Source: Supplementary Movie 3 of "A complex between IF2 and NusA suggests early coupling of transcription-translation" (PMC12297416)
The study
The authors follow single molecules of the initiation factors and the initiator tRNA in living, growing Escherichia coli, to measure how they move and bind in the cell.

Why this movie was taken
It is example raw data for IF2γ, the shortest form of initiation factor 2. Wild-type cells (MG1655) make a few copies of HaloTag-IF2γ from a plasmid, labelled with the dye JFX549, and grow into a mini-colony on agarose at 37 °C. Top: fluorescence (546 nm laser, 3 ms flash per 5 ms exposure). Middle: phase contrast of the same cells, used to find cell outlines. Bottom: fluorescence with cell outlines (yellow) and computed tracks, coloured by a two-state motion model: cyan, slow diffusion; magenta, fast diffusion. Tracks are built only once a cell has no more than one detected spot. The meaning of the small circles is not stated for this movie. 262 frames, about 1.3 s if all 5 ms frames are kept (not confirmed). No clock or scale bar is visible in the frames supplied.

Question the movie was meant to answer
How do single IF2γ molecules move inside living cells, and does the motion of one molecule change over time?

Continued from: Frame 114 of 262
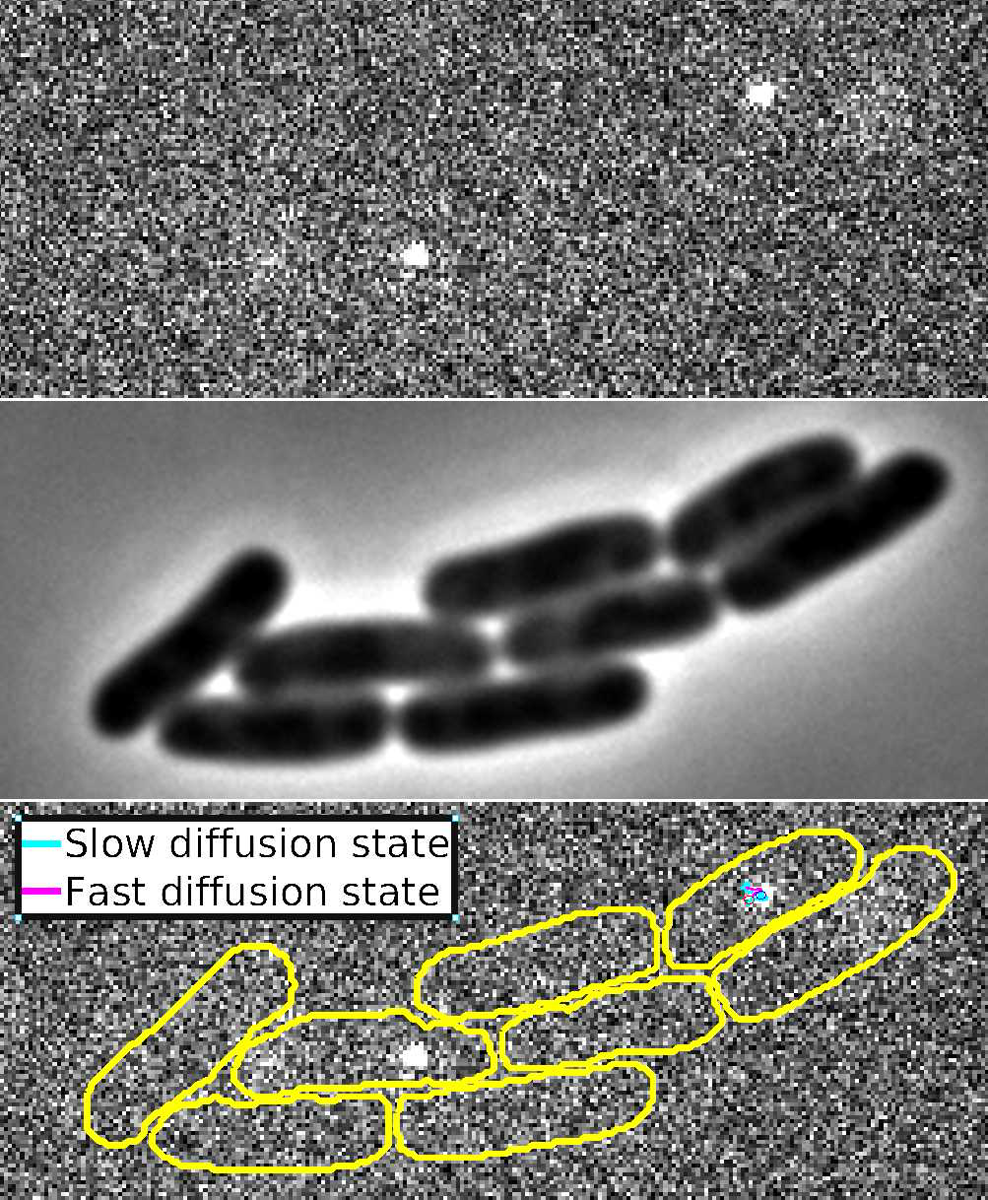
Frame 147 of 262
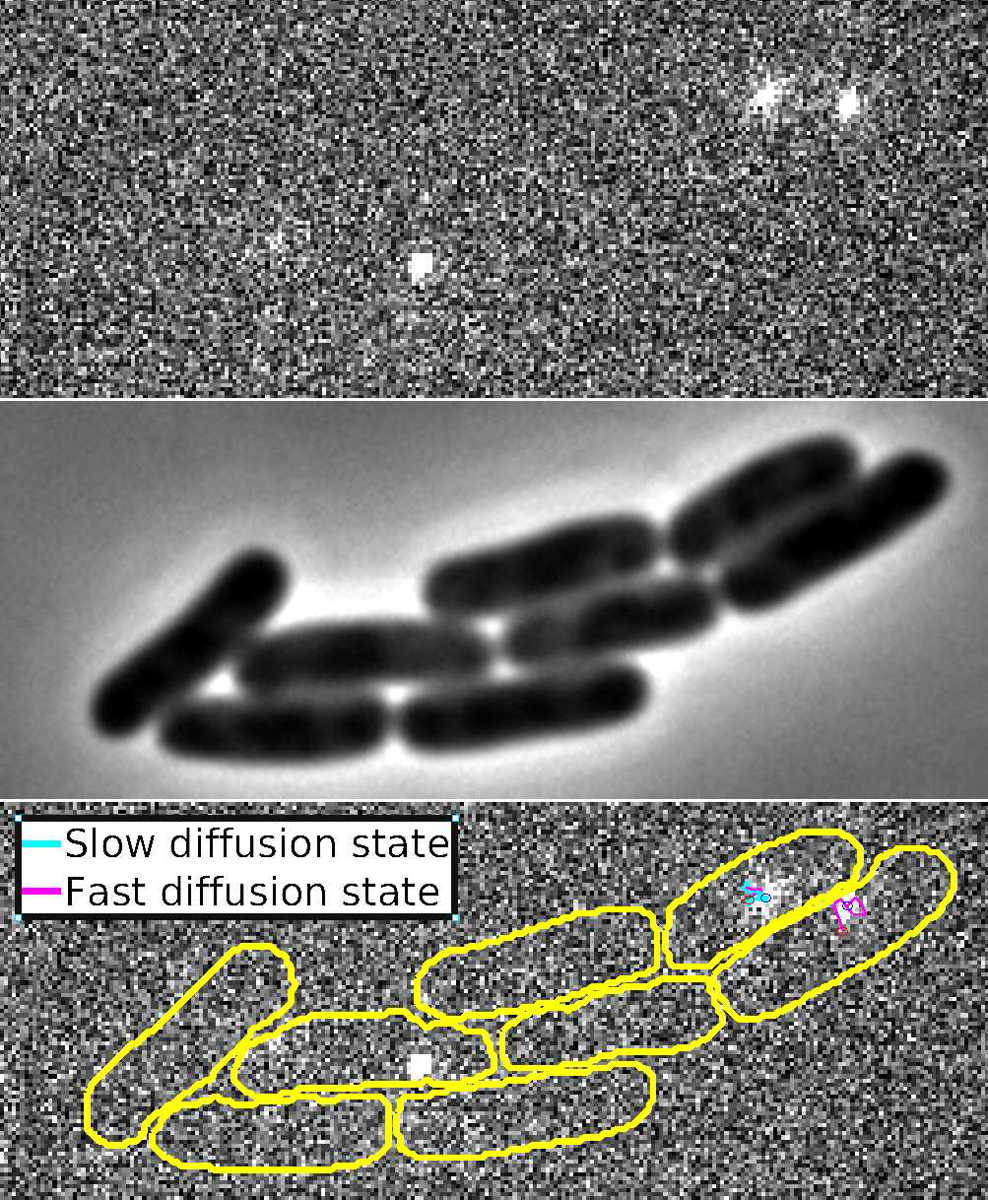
IF2γ in the rightmost cell moves in and out of focus, with no stable rebinding seen over about 165 ms. Its molecule alternates between haze and a compact spot, then stays sharp long enough to gain a new track of all-fast steps that double back within a small region near the cell edge, as expected of undirected searching.

In the former three-spot cell, a second molecule condenses clearly at some distance from the fixed one, then fades back to haze. This strengthens the case that a second molecule keeps the cell untracked. Another sharp spot then stays almost still for about 40 ms on the border with the lower left cell. For two frames it is visible together with both molecules of the three-spot cell, so it is a separate one. The tracking assigns it to the lower left cell and labels it slow. It may be the molecule lost there earlier, returning from a dark period, or another labelled copy.

The nearly fixed neighbour creeps by about a quarter of a cell width, and the upper right molecule holds its site about 0.7 s from the start, although its image broadens at times. Both probably remain attached to something large.

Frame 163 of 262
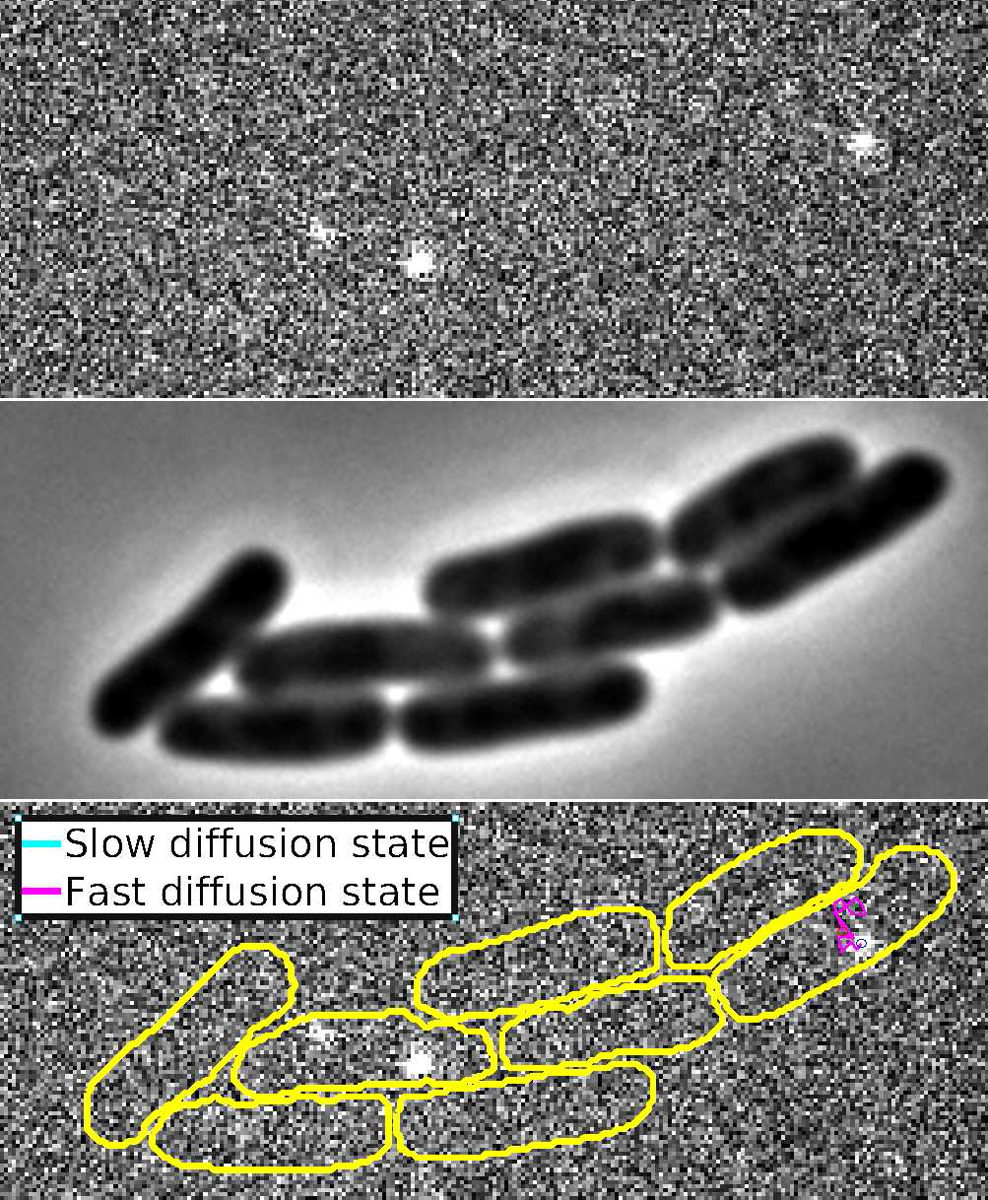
The longest-tracked IF2γ molecule, in the upper right cell, is lost while still in its slow state. After about 0.8 s around one site, it remains bright and compact, then vanishes with its track within about two frames, leaving no clear haze. Its dye probably bleached, although a dark spell is possible. If it bleached, observation ended before attachment did, and the true binding time was longer. Motion alone cannot separate one long-lived complex from repeated quick rebinding nearby.

Next door, the rightmost molecule works across its cell to the opposite edge in all-fast steps, doubling back and dimming briefly on the way. It stays detectable for about 80 ms without settling, so it is probably still searching.

In the former three-spot cell, a faint second molecule condenses twice in the far half, with haze between, while its bright neighbour stays near the site that has held a compact spot since the first frame. This supports two molecules of different mobility in one cytoplasm, and explains the missing track.

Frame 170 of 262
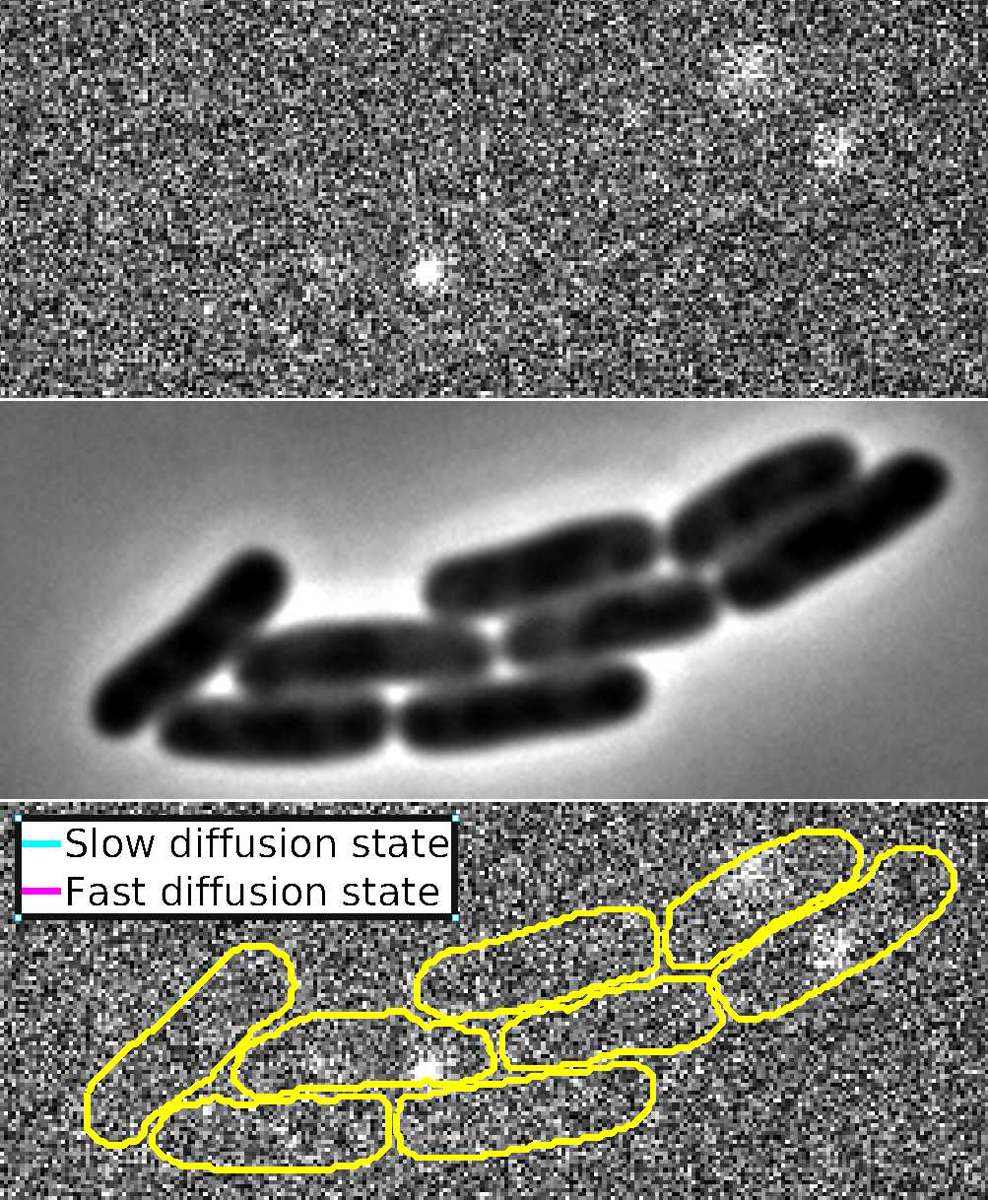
A fluorescent IF2γ molecule reappears in the upper right cell, as broad haze in the final frame, after at least six frames with no clear signal there. This weakens my conclusion that its long-held molecule had bleached. The same dye may have gone dark briefly and recovered, with the factor now released and mobile, or the molecule may have been moving too fast to see. A different labelled molecule becoming fluorescent is equally possible, and one blurred image cannot tell these apart, so the end of that long slow episode is unresolved.

In the rightmost cell, IF2γ stays compact near the cell edge for three frames, then smears and loses its track, as expected of continued rapid diffusion rather than stable rebinding.

In the former three-spot cell, the faint second molecule dissolves into haze too, while its bright neighbour stays compact and shifts only slightly, still consistent with attachment to something large.

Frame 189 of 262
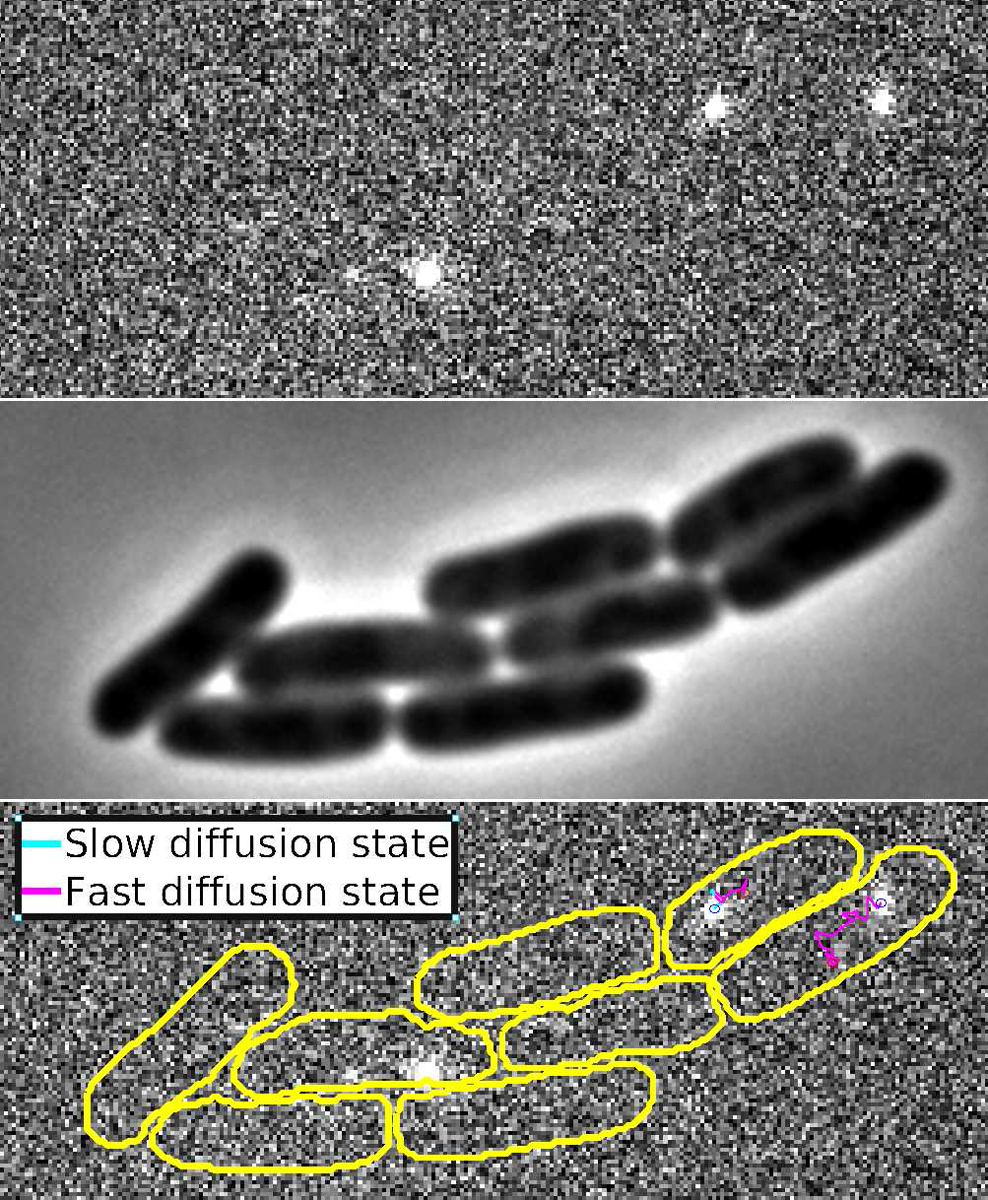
IF2γ in the upper right cell now moves as a mobile factor before briefly slowing, over about 95 ms. Its haze condenses within three frames into a bright spot that steps part-way along the cell on a fast track, lingers for about four frames and gains a short slow segment, then shifts slightly again. The pause could be a brief contact with a 30S subunit, but chance lingering is just as plausible over so few steps. A visible, mobile molecule here fits release of the long-held factor after a dark interval, though a different labelled molecule remains possible.

The rightmost molecule crosses its cell and advances toward the outer pole, doubling back on the way. Its track is all fast although most images are compact, so it is probably still searching, and a sharp spot alone clearly does not mean binding.

In the former three-spot cell, the bright molecule stays fixed while a faint second one condenses intermittently about a cell width away, which still explains the missing track.

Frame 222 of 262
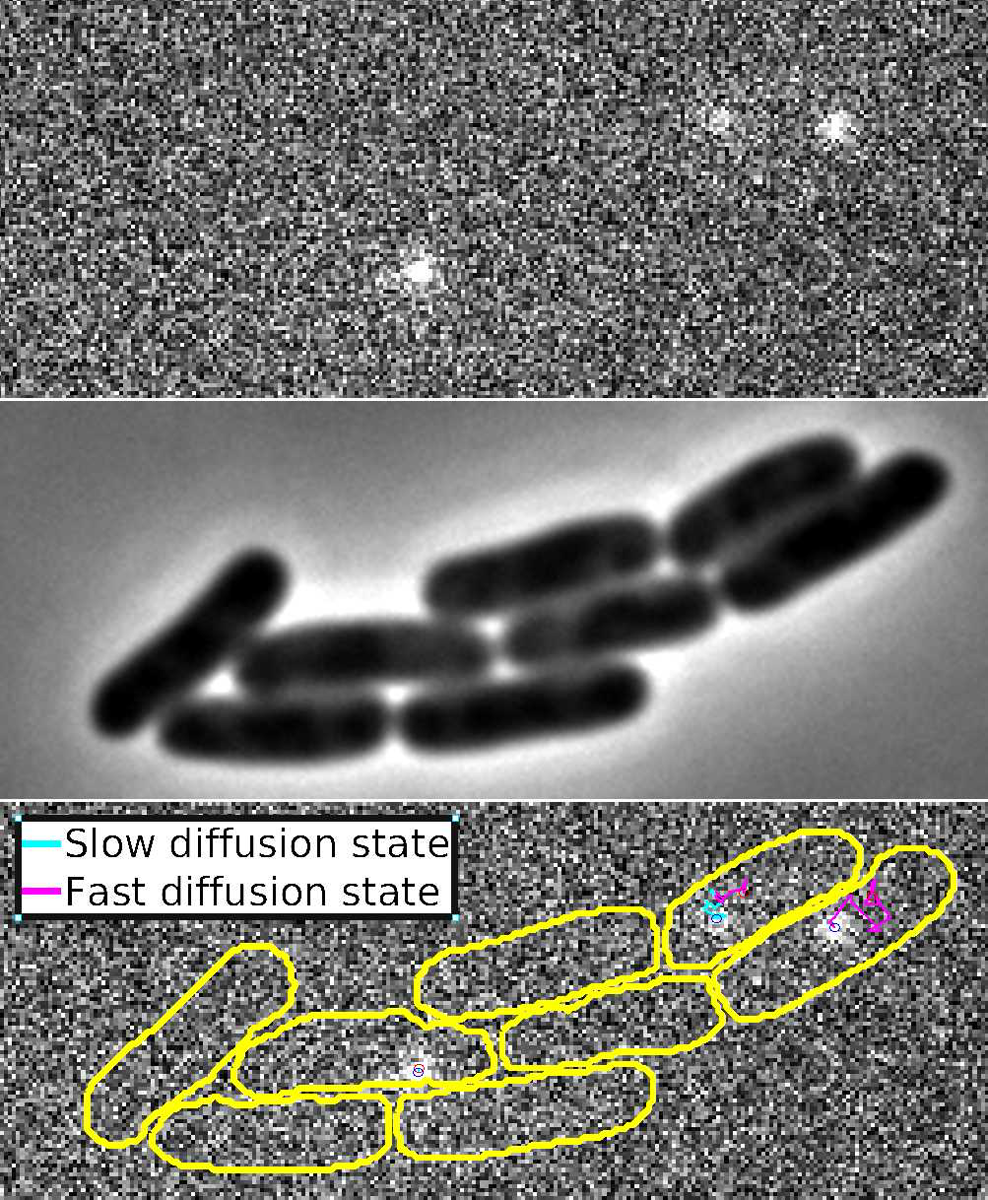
IF2γ in the upper right cell has switched from fast to slow within one continuous track, the clearest such change so far. After its initial run along the cell, the molecule stays within a small patch for about 165 ms, and every new segment is labelled slow. My earlier view that chance lingering was equally plausible now looks weak. It probably bound something large, such as a 30S subunit. Its image dims and broadens at times without moving away, so defocus or small movements within a bound complex are likelier than release.

The rightmost molecule does the opposite. It blurs out of focus toward the outer pole and loses its track, then sharpens and travels back inward in all-fast steps, still apparently searching without stable binding.

In the former three-spot cell, the bright molecule remains nearly fixed and now carries a detection circle. Its fainter companion has come closer, often within half a cell width to a full width, and condenses sharply only two frames before the end. It has therefore not bleached, and the circle means only that a single spot is detected at this moment.

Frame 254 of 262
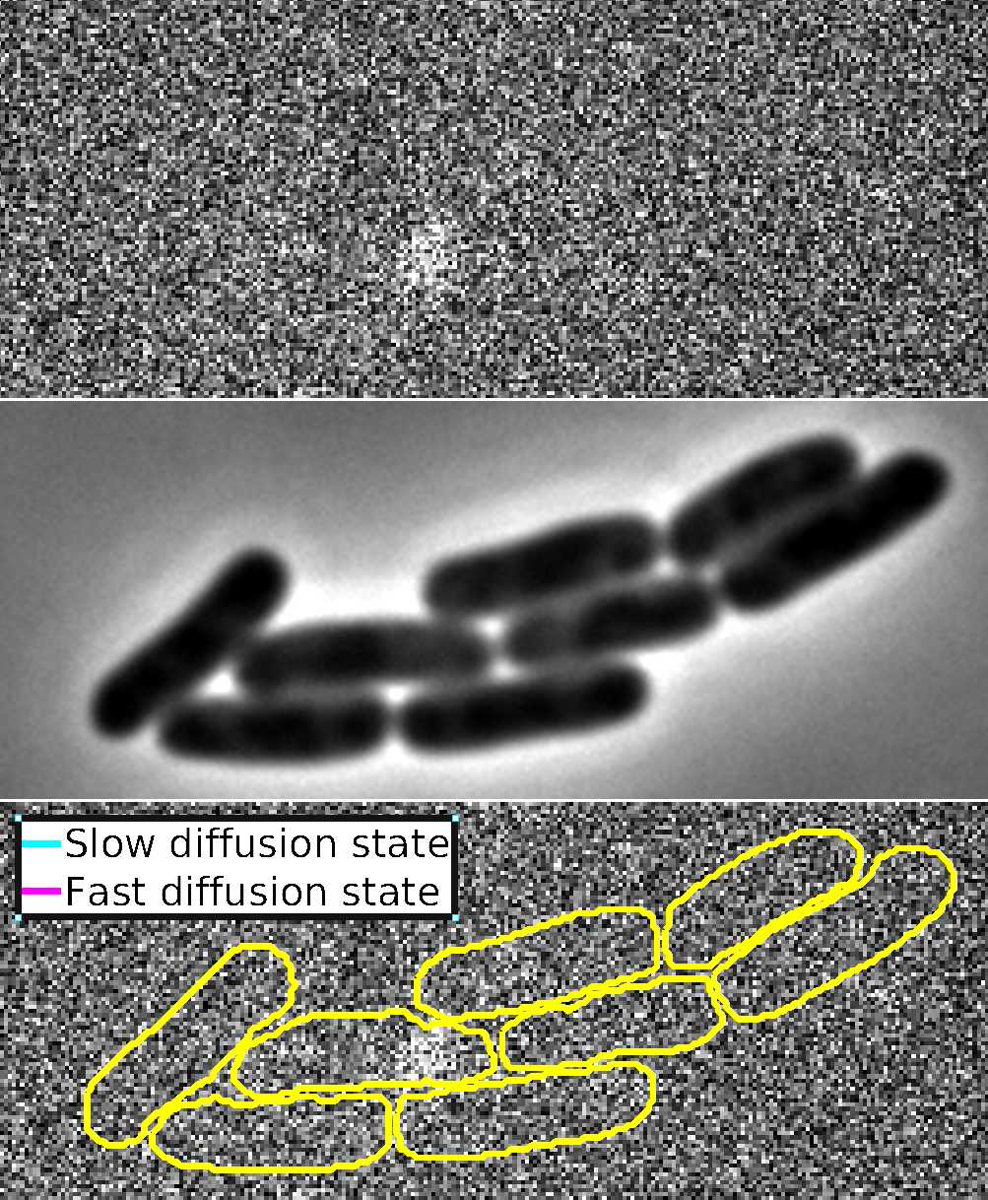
IF2γ in the upper right cell holds its slow site to the end of its visible life. It loses its track part-way, yet its spot stays within a few percent of a cell width, mostly compact, and regains a short slow segment before vanishing in a single step near the end. Such an abrupt loss without displacement fits bleaching rather than release, so this binding, already about 0.3 s long, was again cut short by the dye.

The nearly fixed molecule in the former three-spot cell is finally tracked, with a tiny slow segment, although its companion still flashes up once beside it. It holds its site for roughly 115 ms, then a hazy second signal appears nearby. The compact spot broadens over a few frames until only haze remains, shifted by about a tenth of a cell width. The bound molecule may simply have left focus, or its dye may have bleached and left the companion visible, so this is not a clear dissociation.

The rightmost molecule vanishes from one frame to the next and does not return. Its dye probably bleached while the factor was still searching, so dye lifetime limits how long exchange can be followed.

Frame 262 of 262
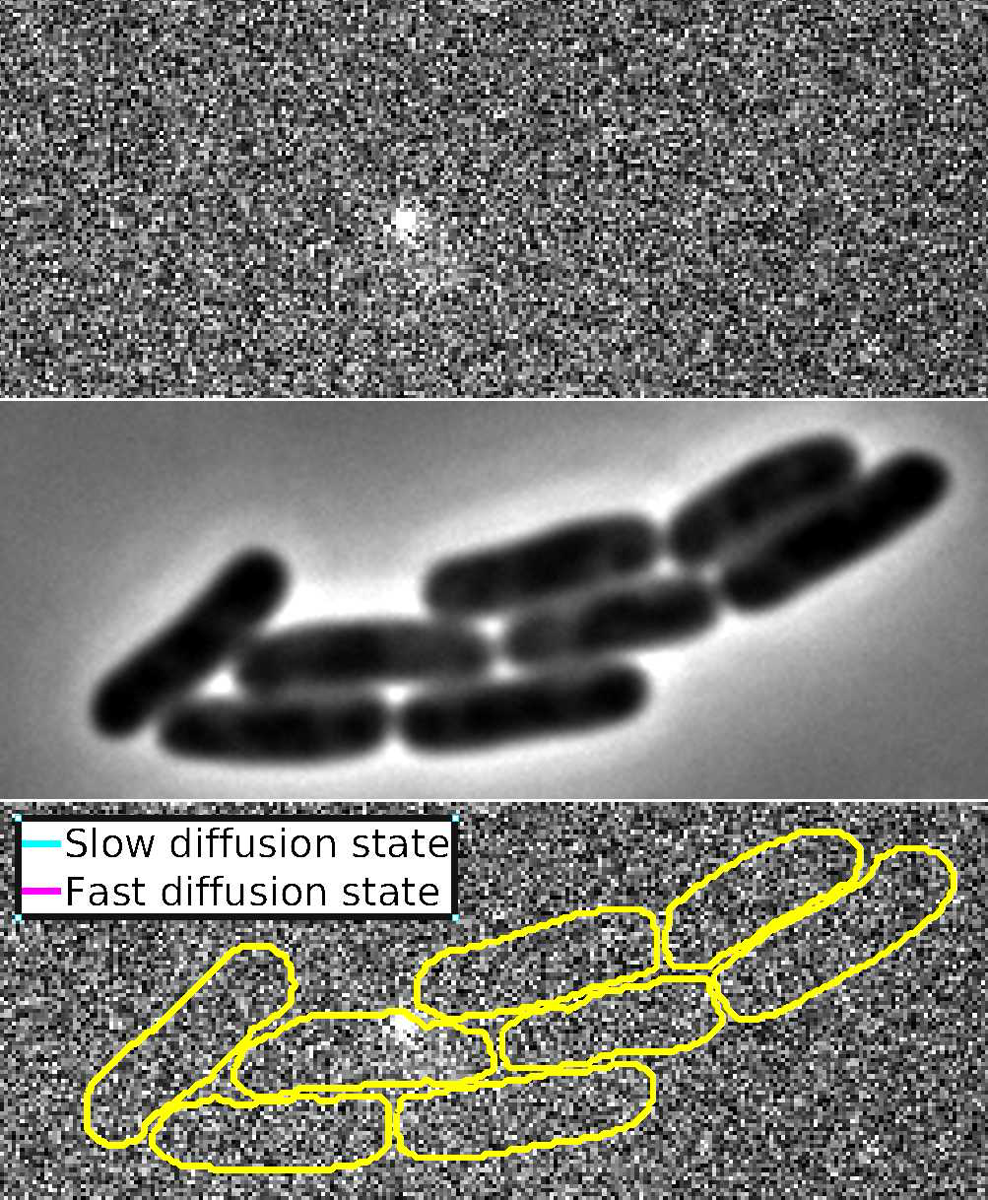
Two IF2γ molecules probably remain in the former three-spot cell as the movie ends. For most of these last 40 ms or so the cell holds only broad haze, centred close to one place beside the old binding site. The haze is too broad for motion during a flash, so this molecule is out of focus and does not appear to roam. A compact spot then emerges at the cell's edge, about half a cell width away, and brightens over the final four frames while staying in nearly the same place, with the haze still beside it.

Spot and haze together suggest two molecules, so bleaching of the formerly bound one now looks less likely; it may be the one out of focus. The new spot has come into focus, and about 15 ms is too short to show whether it has slowed or bound. No track is drawn.

No clear IF2γ signal remains in the other cells, probably because most dyes have bleached. The movie therefore supports switching in both directions, but long binding times are cut short by dye loss.

